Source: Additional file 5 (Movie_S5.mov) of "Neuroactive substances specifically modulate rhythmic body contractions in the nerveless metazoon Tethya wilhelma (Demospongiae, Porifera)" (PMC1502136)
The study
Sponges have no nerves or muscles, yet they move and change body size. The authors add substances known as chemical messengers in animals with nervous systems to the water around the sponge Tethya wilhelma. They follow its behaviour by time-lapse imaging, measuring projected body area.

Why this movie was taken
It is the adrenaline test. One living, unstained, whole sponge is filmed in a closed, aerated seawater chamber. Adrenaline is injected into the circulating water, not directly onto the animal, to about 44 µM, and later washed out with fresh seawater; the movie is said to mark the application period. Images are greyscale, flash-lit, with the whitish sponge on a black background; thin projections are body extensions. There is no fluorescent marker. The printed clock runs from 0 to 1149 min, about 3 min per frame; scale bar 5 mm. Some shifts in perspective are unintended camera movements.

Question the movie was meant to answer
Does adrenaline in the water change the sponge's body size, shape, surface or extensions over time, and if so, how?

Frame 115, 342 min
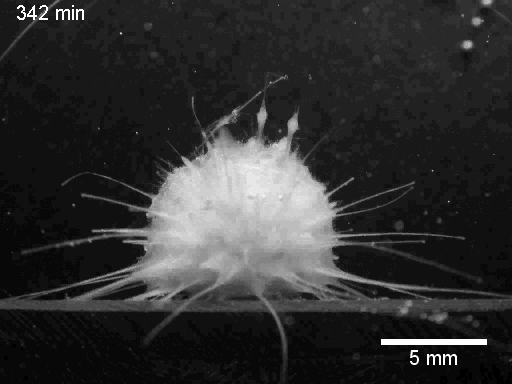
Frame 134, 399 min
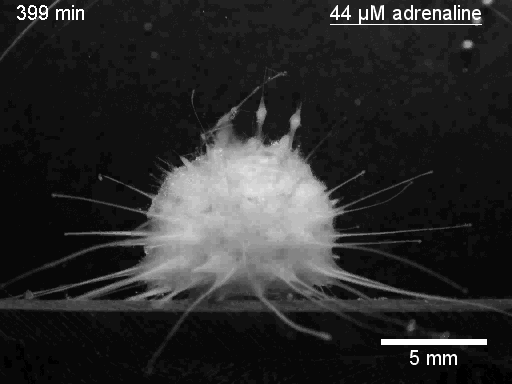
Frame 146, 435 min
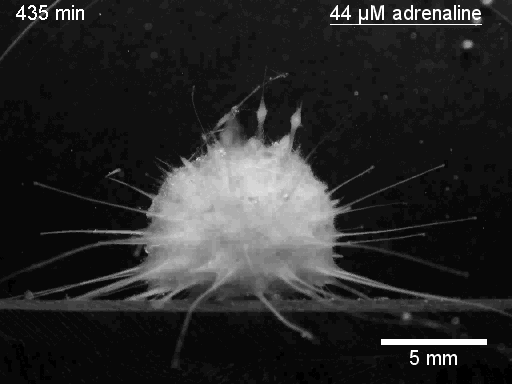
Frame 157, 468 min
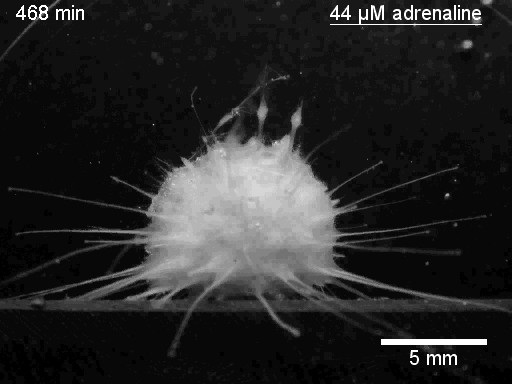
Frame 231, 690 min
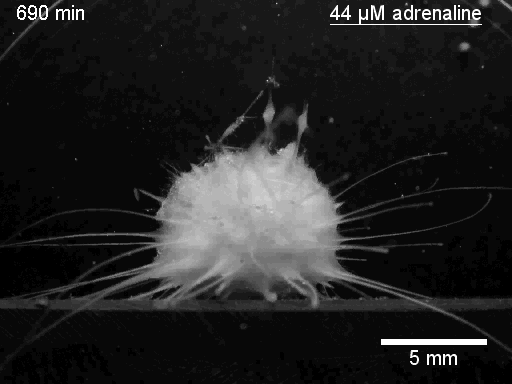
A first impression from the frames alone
Possible subthreshold 'missed beats' near the times contractions were due. Seen: in the kymograph the shoulder settles slightly at about frames 128-135 (381-402 min), when the fifth contraction was due. The body also slowly loses 7-9% of its area and partly regains it between about 612 and 645 min, roughly 85-115 min after the 528 min onset. Inference: the pacemaker may keep cycling near its normal period while the signal fails to spread, which differs from a slowed clock. The first dip is very small, and the long intervals are not whole multiples of the baseline period.

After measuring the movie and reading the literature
Sponge shrinks slightly when contractions are due
In two of three gaps between contractions under adrenaline, one sponge shrank slowly by 6-9% at about the time a contraction was due, and contracted fully only later; whether these were failed contractions is untested.

The sponge Tethya wilhelma beats without nerves or muscles: untreated, this animal contracted every 90-96 min, losing about 43% of its outline above the base. In adrenaline the gaps grew to 240 and 159 min. Does anything happen inside them? What follows comes from one animal, and nothing here tests the cause.

In two of three adrenaline gaps the outline shrank slowly: by 5.8% at 381-414 min and by 9.1% at about 606-645 min, against plateau noise of about 0.5%. The third gap showed 2.1%, no more than noise, before the wash. The camera did not move: landmarks stayed within about 0.3 px while a bud sank 5.5 and 6.7 px. Surface texture confirms the second decline (7-8%); for the first it gave 6% in one comparison and 1.5% in another. The first is a step that hardly recovers; the second rebounds by 4.8%. Both are about ten times slower than real contractions. The second starts left and reaches the right about 18 min later; the first does not show this order.

A 1.5% decline is reached 72-75 min after the last minimum before the drug, 75-87 min after washing, and 87 and 78 min in these two cycles. So shrinking begins about when a beat is due. I favour a started but stalled contraction, at about 40%. Nearly as likely is that a fully inflated sponge simply sags: in all nine cycles decline follows the end of expansion by 3-5 frames, so timing cannot decide. Against the stalled contraction, none of three untreated cycles shows a slow prelude. Sagging also occurs in long gaps in the NO and cAMP movies, and the NO movie has two small dips with rebound. Eight nicotine-movie cycles show none.

The stronger proposal, a pacemaker ticking at its old period while the signal fails to spread, does not hold. Both declines involve every visible sector, and full contractions arrive at about 2.6 and 1.7 baseline periods. A drop at 486 min is set aside because camera or dish moved in that frame.

The paper reports longer irregular cycles and says the sponge stays expanded with no local contractions visible. Its Fig. 5a plots the second decline without comment. Attenuated contractions are known in this species under caffeine, glycine and NO, and a small slow response in Ephydatia with ATP. This is a new case of a known kind. Several animals, with the canals in view, would be needed to separate a stalled contraction from a sag.

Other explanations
1. Slow loss of inflation or tone once expansion ends, unrelated to the beat (about 38%, nearly equal). For: decline 1 is a step without recovery; three S6 gaps and one S7 gap sag by 5-8% after peak; timing follows the end of expansion. Against: decline 2 rebounds and is one-sided in onset.
2. Posture change or sway altering the projected outline (about 12%). For: in decline 2 the right side bulges about 2% while the left falls, and the body shifts 1-2 px right; one view only. Against: width and height both end smaller and texture strain falls 7-8%.
3. Slowed clock with random small contractions (about 8%). For: intervals are not whole multiples. Against: onset latencies close to baseline, though only two.
4. Camera, dimming, threshold or crossing extensions (about 2%). Against: static landmarks are still, threshold is locally normalised. It does apply to the abrupt f163 step, where landmarks approach each other by about 7 px (roughly 3% in area). The later 4% recovery with still landmarks suggests a brief real twitch, perhaps from the same knock (inference).

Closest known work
Nearest, opened: PMC1502136 (source). Same: attenuated contractions in this species under caffeine, glycine and NO; longer intervals under adrenaline; Fig. 5a plots decline 2. Differs: it does not describe small shrinkages under adrenaline. Left as new: noting them, their size, slowness and onset time.
PMC11883242 (opened, passages): Ephydatia muelleri; at 40 umol/l ATP a 'slow, smaller sneeze-type behaviour', with a suggested threshold. Same: small slow response, threshold idea. Differs: evoked by ATP, freshwater sponge, canals measured, no endogenous beat.
PMC4237394 (opened, passages): Tethya wilhelma; contraction waves travel over sponge bodies; re-expansion has two phases. Differs: no drug, no stalled cycles.
PMC5157188 and PMC9473484: search abstracts only. Nickel 2004 on the rhythm of this species was not found in my searches and not read; it may already describe incomplete contractions.

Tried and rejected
Fixed-threshold areas: follow the dimming, replaced by local half-brightness. One camera shift from the bubbles: rejected because bubble, debris and body move differently at f163. Frame-by-frame local strain maps: codec refreshes interior texture about every 10 frames, so only net strain was used, which also limits the sway correction. Counting f163 as a second missed beat: rejected, same frame as the camera/dish shift. A fixed 93-min clock from f101: full contractions fall off phase. A slow travelling onset as a feature of both declines: rejected, seen only in decline 2. No p-value for timing: two events chosen after the fact and confounded with the end of expansion.

